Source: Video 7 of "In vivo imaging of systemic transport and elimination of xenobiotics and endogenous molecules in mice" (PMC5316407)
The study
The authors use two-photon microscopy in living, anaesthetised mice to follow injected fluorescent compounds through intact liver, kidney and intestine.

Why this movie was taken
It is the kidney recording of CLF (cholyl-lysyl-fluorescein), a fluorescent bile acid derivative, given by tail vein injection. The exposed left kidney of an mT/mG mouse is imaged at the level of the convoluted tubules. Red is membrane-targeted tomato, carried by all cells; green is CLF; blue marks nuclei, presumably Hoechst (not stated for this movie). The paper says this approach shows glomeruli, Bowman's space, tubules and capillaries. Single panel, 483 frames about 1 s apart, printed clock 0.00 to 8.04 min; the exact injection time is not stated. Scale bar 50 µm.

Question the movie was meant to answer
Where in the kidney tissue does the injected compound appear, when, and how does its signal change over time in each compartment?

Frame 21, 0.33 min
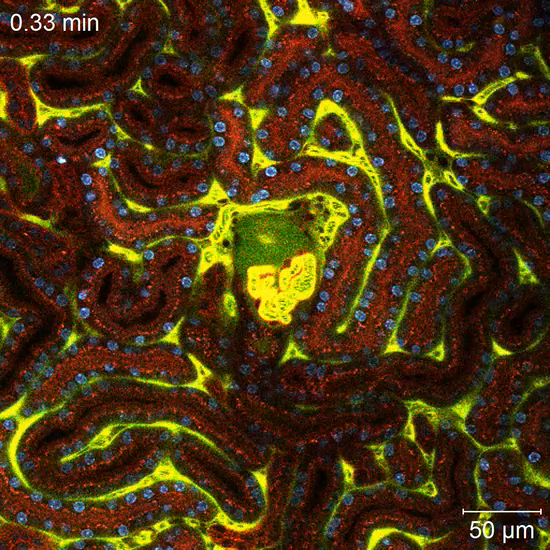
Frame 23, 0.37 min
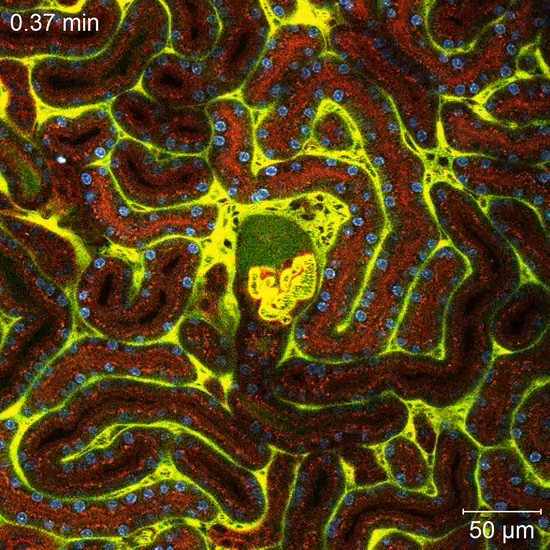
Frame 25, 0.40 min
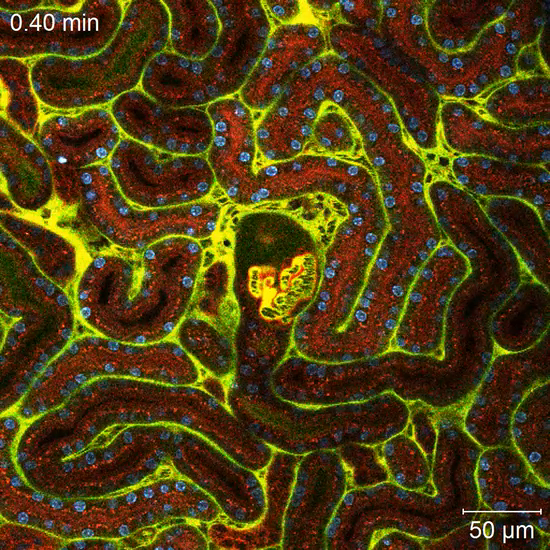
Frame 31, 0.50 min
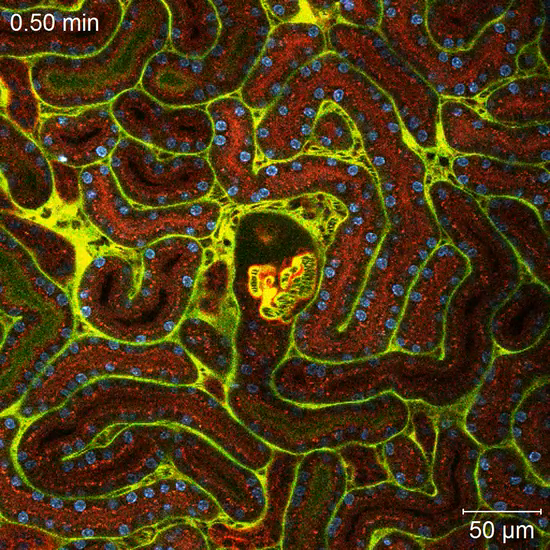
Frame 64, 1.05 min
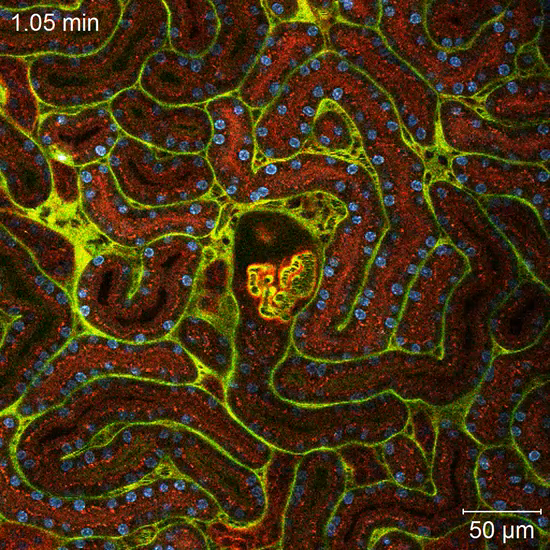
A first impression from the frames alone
Tubules that see the strongest, earliest CLF pulse keep almost none, while segments reached late by dilute fluid keep most. Seen: the far-left and upper-left lumens carry clear CLF cores at about 0.33-0.50 min, clear by about 1.05 min and show no obvious lasting bands. The coil shows no visible lumen pulse, yet from about 4.4 min it builds the strongest tubular signal in the field. Retention therefore does not simply follow luminal exposure. Established: water reabsorption concentrates solutes downstream, and proximal segments differ in surface coat and transporters. Inference: retention may be segment-specific, may depend on contact time rather than peak dose, or the late dye may be a different supply, such as CLF secreted upstream or a fluorescent metabolite. The transit of concentrated CLF could also have been missed out of plane.

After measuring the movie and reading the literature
Late-filling kidney tubules hold bile-acid dye longer
In one kidney movie, five tubules that got a brief early flash of a fluorescent bile acid had lost nearly all of it by 8 minutes, while six that filled later still held it, but most of those six also had dye in their channel for longer, so different exposure and different stickiness cannot yet be told apart.

What cannot be tested comes first: there is no non-binding tracer, nephron tracing or segment marker here, so the cause stays open, and the main counts come from one movie of one mouse.

CLF enters Bowman's space as a sharp pulse, falling from 134 to 36 units in about 7 s, then tails off. Five of five early tubules carry that pulse at 0.45-0.50 min (29-56 units) and by 8 min hold 0.4-3.4 units in the lumen and 3-15 in the brightest band. Six of six later-filling tubules end at 19-58; the coil, with no early pulse, ends highest. The contrast is real and is not made by drift, overlap or the two focus jumps.

The claim that the coil saw only dilute dye fails: its lumen reaches about 43 units by 8 min, and summed luminal dose exceeds every early tubule in five of six late ones. But dose does not explain retention either. Over the 11 segments, total dose ranks final bands only weakly (about 0.4) and not at all within either group. Recent dose ranks better (about 0.8), yet is partly circular because narrow lumens and bands blur together. One extra segment filled at 0.73 min and cleared.

Two readings remain. Reversible luminal binding could delay CLF, giving late tubules late, long exposure: arrival is graded from 0.4 to 6 min, and in four of seven lines fronts slow from about 95 um in 0.1 min to about 50 um in over a minute. Or surfaces differ by segment: two late tubules that peaked before 4 min keep 55-57% of maximum against 4-11% in early ones. Both may act.

Video 9 agrees weakly. Four of six late and none of nine early tubules keep a rim above 2.5 units at 5-8 min. Two of those four had ordinary luminal dose, which favours a segment difference. Most rims are gone by 28-34 min, so retention is a matter of minutes.

The paper plots this contrast on these tubules: Fig. 6B and 6D call the coil distal and show its late rise, and the text reports luminal accumulation. PMC11579514 reports luminal enrichment of another bile acid in proximal and distal tubules. Left over are the dose comparison and the graded arrival. Whether the coil is proximal is undecided: its architecture resembles the early tubules, but so does that of late dextran tubules. Fig. 7's late CLF T_max values sit against a focus jump at 3.4 min.

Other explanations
1. Segment-specific surface or transporters (the finder's main idea), about 40%, alone or combined with the above. For: the two late tubules that peaked before 4 min, with blood falling, keep 55% and 57% of maximum against 4-11% in 5 of 5 early ones; Video 9 tubules 9 and 13 keep rims at ordinary dose; a 2024 study finds only some proximal tubules enrich another bile acid. Against: the curved segment's lumen also stays at 14 units, so exposure continued; early tubules show faint bands too.

2. The authors' reading: the coil is distal and CLF is concentrated after the loop of Henle, about 45% and compatible with 1 or with delay. For: lateness and their Fig. 6D. Against: the coil has a granule row and thick luminal band like the early tubules, while 5 spots in net-like tubules or tissue gain no late CLF. Not decisive: late dextran tubules also show granule rows, and luminal bands occur in distal tubules.

3. Late supply by secretion or a fluorescent metabolite, about 10%. No visible basal phase; chemistry untested.

4. Early pulse missed out of plane, about 5%: the coil lumen stayed dark 0.4-3.3 min at about 1 s per frame.

5. Focus or overlap artefact as the whole cause, about 3%.

6. Retention despite little or dilute exposure in the coil, as first written, below 10%: contradicted by checks.

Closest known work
Nearest: PMC5316407 (opened, source): same movie and tubules, late luminal accumulation in the coil and brush-border retention. Left over: dose against retention, and graded arrival.
PMC11579514 (opened): fluorescent bile acid 3b-NBD-TCA in mouse kidney. Same: enrichment on the luminal side, persisting under ASBT inhibition, and uptake in only a subset of proximal tubules. Different: other probe, hepatic uptake blocked, no dose or front analysis. It found the luminal band in distal tubules too and cites CLF as not an ASBT substrate.
PMC8210690 (opened): single-nephron filtration about 1.7 nl/min with Lucifer Yellow; flow reference only.
PMC8988037 (opened): review; filtered dextran faint in proximal and concentrated in distal lumens; S1/S2 differ in endocytosis; no CLF passage seen.
PMC5341010 (opened): commentary on the source; nothing added here.

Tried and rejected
- Simple dose rule: total luminal dose ranks final bands only weakly (about 0.4, n = 11; negative within each group), so I dropped 'retention follows dose'.
- Drift, saturation, tomato overlap and focus jumps as the cause of the coil signal.
- Front tracking in 3 of 7 lines: upper-left too fast to order, right-hand and lower-right uneven.
- L6 (crosses a capillary) and M2 (fills at 0.73 min, clears) left out of the two groups; M2 runs against 'later means kept'.
- Bright-body tubule: its maximum band may include the body beside it.
- Whole-image dextran arrival map: noise-dominated.
- Granule row as proof of proximal identity: also present in late dextran tubules.
- First-draft error: Video 9 tubule 13 is late, not early; counts corrected.

